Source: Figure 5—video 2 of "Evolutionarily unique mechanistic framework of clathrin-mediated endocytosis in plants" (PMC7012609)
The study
The authors use electron microscopy and live imaging of Arabidopsis thaliana roots, hypocotyls and root protoplasts to describe how clathrin-coated vesicles form at the plasma membrane and what happens to them afterwards, and to test the part played by actin.

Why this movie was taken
It is part of a set following endocytic vesicles together with the Golgi and the early endosome/trans-Golgi network (EE/TGN) near the cell surface. It shows hypocotyl epidermal cells (3-day-old dark-grown seedlings) expressing CLC2-GFP (clathrin light chain; per the paper, small foci are endocytic spots and larger structures are EE/TGN) and ST-RFP (Golgi). No drug treatment is mentioned. The colours are not stated, but appear to be green for CLC2-GFP and red for ST-RFP. Single merged panel, dual-channel TIRF, which lights only about the outer 100 nm of the cell. Yellow arrows mark clathrin-coated vesicles. The printed clock runs from 0.0 to 32.3 s; the related still figure gives 1.9 s between images. Some file frames are repeats. Scale bar 2 µm.

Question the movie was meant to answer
How do clathrin-coated vesicles and the Golgi with its EE/TGN behave relative to each other near the cell surface?

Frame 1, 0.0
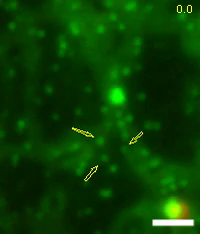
The outer cortex of these hypocotyl epidermal cells is the site of clathrin-mediated endocytosis. Clathrin triskelia, each heavy chain carrying a light chain such as CLC2, assemble with adaptors into a coat as the plasma membrane bends inward. From other work, dynamin-related proteins help cut the vesicle free, and it delivers its cargo to the trans-Golgi network, which in plants doubles as the early endosome. The EE/TGN carries clathrin of its own and can sit against a Golgi stack or travel independently, generally driven by myosin on actin. The experiment asks how vesicles behave when these organelles come near them, and whether the coat is still on when they meet.

At the start, CLC2-GFP marks dozens of small, dim foci, probably endocytic sites at different stages of assembly; the three arrowed ones are among them. Two much brighter bodies, nearly 1 µm across, fit EE/TGN. One has ST-RFP partly overlapping and offset to one side, as expected for a TGN beside its Golgi stack. The other shows no detectable ST-RFP, so it may be a free EE/TGN, or its Golgi may lie too deep for TIRF. Hazy CLC2-GFP bands are probably soluble clathrin in cytoplasm, with the vacuole pressing close to the membrane in the darker areas. One frame cannot show movement.

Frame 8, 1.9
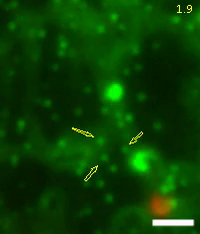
The cortex now shows two kinds of behaviour: endocytic foci that hold their place and organelles that travel. A bright, crescent-shaped CLC2-GFP body, probably EE/TGN, has come to lie right beside one arrowed vesicle. The ST-RFP Golgi has shifted about 1 µm and keeps only a small CLC2-GFP patch at its edge. The crescent may be the TGN that overlapped this Golgi, pulled away at roughly 1.5 µm/s, a speed suited to myosin on actin; in other Arabidopsis cells part of a Golgi-associated TGN can split off with its clathrin (PMC7997971). It could equally be a separate EE/TGN that rose into the TIRF layer while the Golgi's own TGN turned or sank out of it, and one 1.9 s step cannot decide.

The free EE/TGN moved only about 0.3 µm. The three arrowed foci did not visibly move, so they are probably still held at the plasma membrane. Several other small foci vanished or appeared; known coat lifetimes of tens of seconds suggest that some were mobile vesicles or TGN fragments. Closeness alone does not show contact.

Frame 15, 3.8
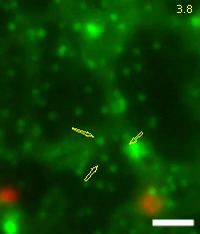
The crescent-shaped EE/TGN has reached the arrowed vesicle: its CLC2-GFP signal moved about 0.6 µm toward that site and now overlaps it. The vesicle can no longer be resolved, so it may be docked, merely covered by the brighter organelle's glow, or gone. The other two arrowed foci have held their places, which argues that the organelle came to the vesicle rather than the membrane shifting. Its more compact outline probably reflects turning or a change in depth.

The crescent averaged about 0.3 µm/s, slow compared with the 1.5 µm/s suggested earlier, and it remains over 2 µm from the ST-RFP Golgi, behaving as an independent EE/TGN. That Golgi moved about 0.4 µm, and the CLC2-GFP patch at its edge now sits on a different side, as if the pair had rotated.

The other free EE/TGN has left its place. It may have sunk, leaving the dim body nearby, or run about 3 µm to where a bright body has appeared. A second Golgi has also entered, with a CLC2-GFP body about 1.4 µm away.

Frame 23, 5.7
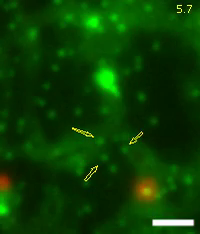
The EE/TGN has passed over the arrowed endocytic site without carrying it away. With the bright body gone, a small CLC2-GFP focus is visible again at the marked spot, about as dim as the other two arrowed foci, which have not moved. The earlier overlap was therefore probably masking rather than lasting docking; brief contact remains possible, and the vesicle is probably still held at the plasma membrane with its coat on.

A large EE/TGN now lies about 3.7 µm away, with a tail pointing back toward that site. If it is the same organelle, it sped up from about 0.3 to 1.9 µm/s, suiting bursts of myosin-driven travel on actin. Alternatively, the dim body between them moved about 1.3 µm and rose into the TIRF layer.

The ST-RFP Golgi slid about 0.7 µm while its CLC2-GFP patch moved only about 0.3 µm and now overlies its centre. The patch may be an endocytic site above the Golgi, although most membrane-held foci shifted much less; a TGN that lags and turns beside its stack fits too. The second Golgi and its CLC2-GFP neighbour shifted in the same direction, suggesting a loosely linked pair.

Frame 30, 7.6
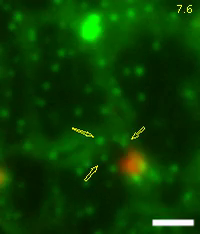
The Golgi is now heading into the group of arrowed vesicles. Its ST-RFP stack moved about 1.4 µm in this step, roughly 0.75 µm/s and its longest run so far, again fitting myosin transport on actin. Two CLC2-GFP patches now sit on its trailing side and none remains where the stack was. That favours TGN travelling with its Golgi over a fixed endocytic site above it, although a coat lost in the same interval could look similar.

The arrowed vesicle nearest the Golgi now appears about 0.35 µm farther along the Golgi's path, without touching it. It may have come free with its coat still on. Two dim foci were already present just ahead of it, and the signal partly blends with one of them, so a neighbour may contribute. The other two have held still.

The free EE/TGN probably ran about 2.6 µm and now overlaps another CLC2-GFP body in a two-lobed shape; fusion cannot be told from overlap. Its departure uncovered a stationary focus where its "tail" ended, so the tail was probably partly an endocytic site.

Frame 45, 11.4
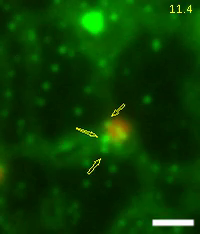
The Golgi moves in among the arrowed vesicles, and two of them leave their long-held places as it arrives, with their coats apparently still on. The ST-RFP stack advanced about 0.8 µm, then 1.1 µm. The pair beside its path held still during the first step; then one shifted about 0.3 µm toward the stack and the other about 0.45 µm along its line of travel. A neighbouring unarrowed focus stayed fixed, so the membrane itself did not slide. Both movers brightened and nearly merged, so overlapping TGN clathrin may contribute.

The vesicle ahead of the Golgi is harder to follow. The marked signal appears to have moved about 0.5 µm and then 0.8 µm the same way as the stack, and now touches its edge. At 9.5 s, however, it lay on a dim, fixed focus already seen there at 5.7 and 7.6 s. The vesicle may have reached that site, or the site may have brightened while the vesicle itself was lost.

CLC2-GFP at all three marked places fits coated vesicles just leaving the plasma membrane. Only the leading signal touches the ST-RFP edge; the others lie about 0.2 and 0.6 µm outside it. Shared actin tracks, tethering to the TGN or dragging by moving cytoplasm could each explain the shifts. The free EE/TGN has paused and rounded up.

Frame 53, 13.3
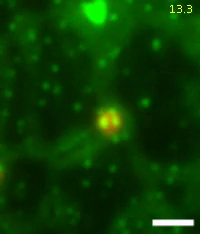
The three arrowed vesicles can no longer be told apart from the Golgi and its probable TGN. The ST-RFP stack moved about 0.6 µm across the flank where they had gathered, and their separate CLC2-GFP foci are gone, along with the arrows. Two bright CLC2-GFP spots about 0.6 µm apart now overlie the stack. Two fainter foci just behind it sit where dim foci lay before the Golgi came through, so they are probably endocytic sites it has uncovered, not clathrin it trails.

The vesicles may have joined the Golgi-associated EE/TGN with at least part of their coats on. This is best supported for the leading one, whose signal touched the stack and lay about 0.2 µm from one of the present spots. The other spot may be the TGN's own clathrin, brought nearer the membrane as the Golgi turned. The two trailing vesicles were last seen about 0.2 and 0.6 µm outside the ST-RFP edge, and both vanished within this 1.9 s step, so rapid uncoating or inward departure explains them as well as capture does. Tethering, fusion and simple overlap look alike here.

The free EE/TGN resumed travel, moving about 0.5 µm away from the Golgi.

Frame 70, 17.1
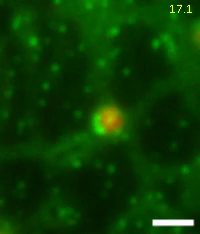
The Golgi has stopped travelling, and its clathrin has rearranged around it. The ST-RFP stack stayed within about 0.3 µm, while the two CLC2-GFP spots first shifted toward one flank. One then became a bright crescent against the stack, and the other faded to a weak central signal. This looks like a TGN turning from a face-on to a side-on view beside its Golgi, although dispersal of clathrin from the second spot would look similar. No coated vesicle visibly re-emerges, so lasting association of the arrowed vesicles with this organelle remains plausible, with fusion and uncoating unresolved.

Other endocytic sites are turning over nearby. One of the two uncovered behind the Golgi brightened, then left its place, with hazy signal now about 0.35 µm nearer the stack; the other held still. Farther off, an unarrowed focus shifted about 0.2 µm toward the Golgi and then vanished as a cytoplasmic band passed, so each may have left the membrane layer or uncoated. Another brightened in place, suggesting coat growth. The free EE/TGN has left the view, and a different Golgi has entered about 1.4 µm from an elongated CLC2-GFP body.

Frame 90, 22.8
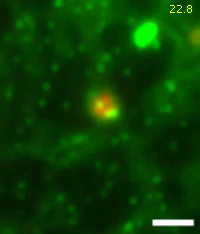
The Golgi and its probable TGN are turning while barely travelling. The ST-RFP stack moved about 0.5 µm, then only 0.2 and 0.1 µm in the next steps. Its CLC2-GFP crescent first resolved into two spots about 0.6 µm apart on the trailing side; one stayed bright at the edge, and clathrin signal now overlies the stack as well. The return of the second spot favours rotation over the clathrin dispersal I considered earlier. These spots may include the arrowed vesicles, but their identities are lost.

A very bright EE/TGN without detectable ST-RFP has also arrived, covering at least 1.7 µm in the last step, roughly 0.9 µm/s, which fits myosin-driven transport. It may be the one that left view, or another. A CLC2-GFP focus that was there beforehand now shows as a shoulder on its flank, unmoved, so this is probably an endocytic site being passed rather than a bud. Between it and the Golgi, a focus that had held still since 7.6 s is gone and two foci lie about 0.3 µm to either side of its place, possibly vesicles on the move. Elsewhere, a focus about 3 µm from the Golgi dimmed almost in place, suggesting uncoating or inward departure.

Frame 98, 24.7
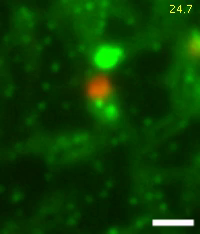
The Golgi has moved out from over its clathrin. The ST-RFP stack travelled about 0.95 µm, while the two CLC2-GFP spots, about 0.7 µm apart, stayed within 0.2 µm and now trail from its rear edge in a shared haze. The earlier rotation alone does not explain this. The TGN, possibly with the captured vesicles, may be lagging on a flexible link or starting to detach; in Arabidopsis root cells, clathrin-bearing parts of the TGN do split from their Golgi (PMC7997971). Alternatively, the spots may be held at the plasma membrane. The stack itself now carries little clathrin signal.

The free EE/TGN ran about 2.2 µm in the same step, roughly 1.1 µm/s, again fitting myosin on actin, and stopped just short of the Golgi's leading side. The Golgi moved toward it, which could mean a shared track or streaming rather than attraction. The focus that had formed its shoulder stayed behind as a dim spot, strengthening the reading of an endocytic site rather than a bud. The two foci now beneath the organelle are masked, so their fate is unknown.

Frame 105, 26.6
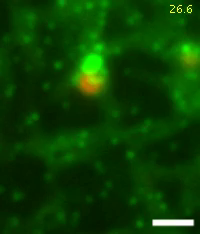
The free EE/TGN has closed on the Golgi, and the two now touch or overlap. It moved about 0.8 µm and the ST-RFP stack about 0.5 µm, bringing their centres from 1.6 to 0.9 µm apart. Docking and simple overlap still look alike.

The Golgi's two trailing CLC2-GFP spots and their haze have left, while clathrin signal now overlies the stack on the side facing the EE/TGN and flanks it. The Golgi's own TGN, perhaps with the captured vesicles, probably caught up and swung around, which weakens my suggestions of detachment or anchoring at the plasma membrane. Loss of those spots, with the new signal coming from the arriving EE/TGN, remains possible. A dim focus near one spot's old position may be an endocytic site it had masked.

One small focus reappears in place at the edge of the EE/TGN's earlier position, so that endocytic site probably survived its passage. A brighter focus just behind the organelle lies where none was seen before it arrived, so it may be a new vesicle or a fragment left by the EE/TGN. The two foci it had covered are not resolved against its glow. The other Golgi moved about 0.7 µm with its CLC2-GFP body still alongside, as a linked Golgi–TGN pair would.

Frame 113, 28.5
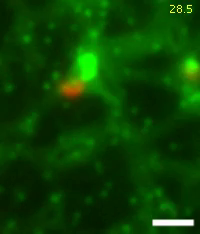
The Golgi is slipping past the free EE/TGN rather than stopping at it, and the two still touch at one edge. The ST-RFP stack moved about 0.9 µm sideways and now looks flatter, as a disc-shaped stack turning edge-on would, while the EE/TGN shifted only about 0.25 µm. Their centres separated from 0.9 to 1.3 µm, yet the EE/TGN lengthened to about 1.4 µm, with its lower end reaching the Golgi.

Most of the clathrin that overlay the stack has gone, leaving a weak signal along the edge facing the EE/TGN. The Golgi's own TGN may have stayed with the larger body, by overlap, tethering or fusion, or the EE/TGN may simply have stretched or turned. The captured vesicles cannot be traced.

A cytoplasmic strand now runs away from the contact, so streaming may have moved the Golgi. The other Golgi and its CLC2-GFP body travelled about 0.7 µm together, remaining a linked pair. Several foci between the strands held still, so the membrane did not slide.

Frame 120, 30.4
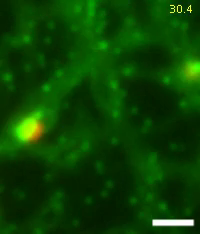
The Golgi and a bright clathrin-bearing EE/TGN have run together along a cytoplasmic strand. The ST-RFP stack travelled about 2.8 µm (1.5 µm/s), and a large CLC2-GFP body now overlaps it, with ST-RFP exposed along one flank. This body is probably the formerly free EE/TGN: its total CLC2-GFP signal is within about 10% of that organelle's in the previous image, and about 1.5 times what this Golgi's own clathrin showed from 11.4 to 24.7 s. It would then have covered about 4.3 µm (2.3 µm/s), with their centres closing from 1.3 to roughly 0.3 µm. That weakens my reading that the Golgi was slipping past, and favours association or a shared actin track. Depth also sets brightness in TIRF, so the Golgi's own TGN rising into the layer while the free one sank is less likely but not excluded. Fast streaming along the strand fits either case.

A small CLC2-GFP projection trails from the body and could be a tubule, a vesicle or an endocytic site beneath it. Neither of the two endocytic foci that the EE/TGN covered at 24.7 s is visible now that it has gone, so they were lost during its passage by departure or uncoating. Two foci beside the route barely moved, so they are probably held at the plasma membrane. The other Golgi and its clathrin partner rotated but stayed paired.

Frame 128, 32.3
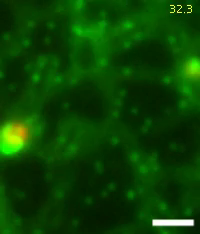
The Golgi and the clathrin-bearing EE/TGN are still together after their fast run, now moving slowly and turning. The ST-RFP stack moved about 0.8 µm (0.4 µm/s, down from 1.5), and the CLC2-GFP body kept pace, swinging from the stack's flank to its leading side. Staying together through a change of speed and direction favours physical association over a chance crossing, though shared streaming remains possible. The clathrin now forms a bright lobe and a weaker one along the stack, perhaps two TGN domains or one seen from a new angle.

The trailing projection faded to haze without uncovering a bright focus, which makes an endocytic site beneath it less likely. The strand behind has thinned, probably as cytoplasm moved on.

One route-side focus I called membrane-held has vanished or jumped about 0.7 µm, so that reading was unsafe. Many others held still. The captured vesicles remain untraceable, leaving fusion and the timing of uncoating undecided.

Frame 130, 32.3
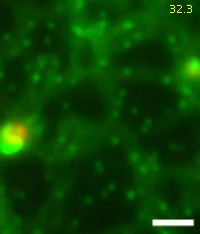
The system shows no new behaviour here: the clock still reads 32.3 s and every focus and organelle is where it was, so this is a repeat of the last image. The stillness does not mean that the Golgi has docked or that the endocytic foci are stable.

The record therefore ends with the ST-RFP stack and its CLC2-GFP-bearing EE/TGN still together. Its strongest evidence on the question remains the gathering of the arrowed CLC2-GFP signals at the Golgi's flank at 11.4 s, when one touched the stack and the other two were still short of it. That is consistent with plant vesicles keeping at least part of their clathrin coat until they meet the EE/TGN, but one vesicle's track is unsure and the other two were lost between images. Whether they then fused, and when they uncoated, stays open.

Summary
Clathrin-coated vesicles form at the plasma membrane, while Golgi stacks and EE/TGN bodies move through the thin cytoplasm beneath it. CLC2-GFP marks both the small endocytic foci and the larger EE/TGN; ST-RFP marks the Golgi. Many foci held still as organelles moved in bursts, from about 0.1 to possibly 2.3 µm/s, which suits myosin on actin or streaming; in tobacco leaf cells Golgi average about 0.7–1 µm/s (PMC8514473).

At 3.8 s an EE/TGN covered one arrowed vesicle, and a focus was visible there again at 5.7 s. From 7.6 to 11.4 s a Golgi advanced on the arrowed group: the nearest vesicle appeared to move ahead of it, and the other two shifted 0.3–0.45 µm once it drew alongside. At 11.4 s one CLC2-GFP signal touched the stack and two lay about 0.2 and 0.6 µm from its edge. By 13.3 s none could be separated from the Golgi and its probable TGN, while two fixed endocytic sites were uncovered behind it. The Golgi then slowed and turned (17.1–22.8 s). A bright EE/TGN without visible ST-RFP met this Golgi at 26.6 s, and the two probably ran off together (30.4–32.3 s).

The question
The movie answers partly. Arrowed vesicles first held their places, then two left them as a Golgi arrived, still CLC2-GFP-positive, and all three disappeared into or beside the Golgi and its probable TGN by 13.3 s. This is consistent with coated vesicles leaving the plasma membrane and meeting the EE/TGN before losing all their clathrin, but does not prove it: the two later movers vanished within one 1.9 s step and may have uncoated or sunk instead. Closeness alone was not enough, since an EE/TGN passed one vesicle without removing it (3.8–5.7 s). Another movie of the same study follows a focus that fades away from any EE/TGN, which its caption reads as coat loss before arrival, so both outcomes may occur.

The movie does not show fusion, prove that the foci were free vesicles, or time uncoating. TIRF blurs overlapping objects, 1.9 s steps make identities uncertain, and one encounter gives no frequency. Actin's role was not tested here.

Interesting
1. One vesicle appeared to move the same way as the Golgi before touching it (7.6–11.4 s). A shared actin track, a tether or moving cytoplasm could explain this. Confidence is low, because at 9.5 s its signal lay on a fixed focus present before and after. Faster imaging with an actin marker, with and without latrunculin B, would test it.

2. The Golgi probably acquired, or rejoined, a separate EE/TGN (26.6–32.3 s), suggesting that Golgi–TGN pairing is reversible; release of TGN from Golgi is known (PMC7997971). The body that ran with the Golgi matched the free EE/TGN in CLC2-GFP signal and exceeded the Golgi's own clathrin about 1.5-fold. Confidence is moderate to low, because depth also changes brightness and only two images follow the run. Photoconverting the free EE/TGN, with a TGN marker and volumetric imaging, would show which body joined.

3. Endocytic sites met passing EE/TGN bodies with mixed outcomes: some reappeared in place (5.7, 24.7 and 26.6 s), while two covered at 24.7 s were gone by 30.4 s. Passage may leave some sites untouched and coincide with the end of others, but such losses also happen without a passage. Confidence is moderate for the observations and low for any effect. Comparing lifetimes of foci marked with a plasma-membrane adaptor such as TPLATE, with and without a passage, would test this.

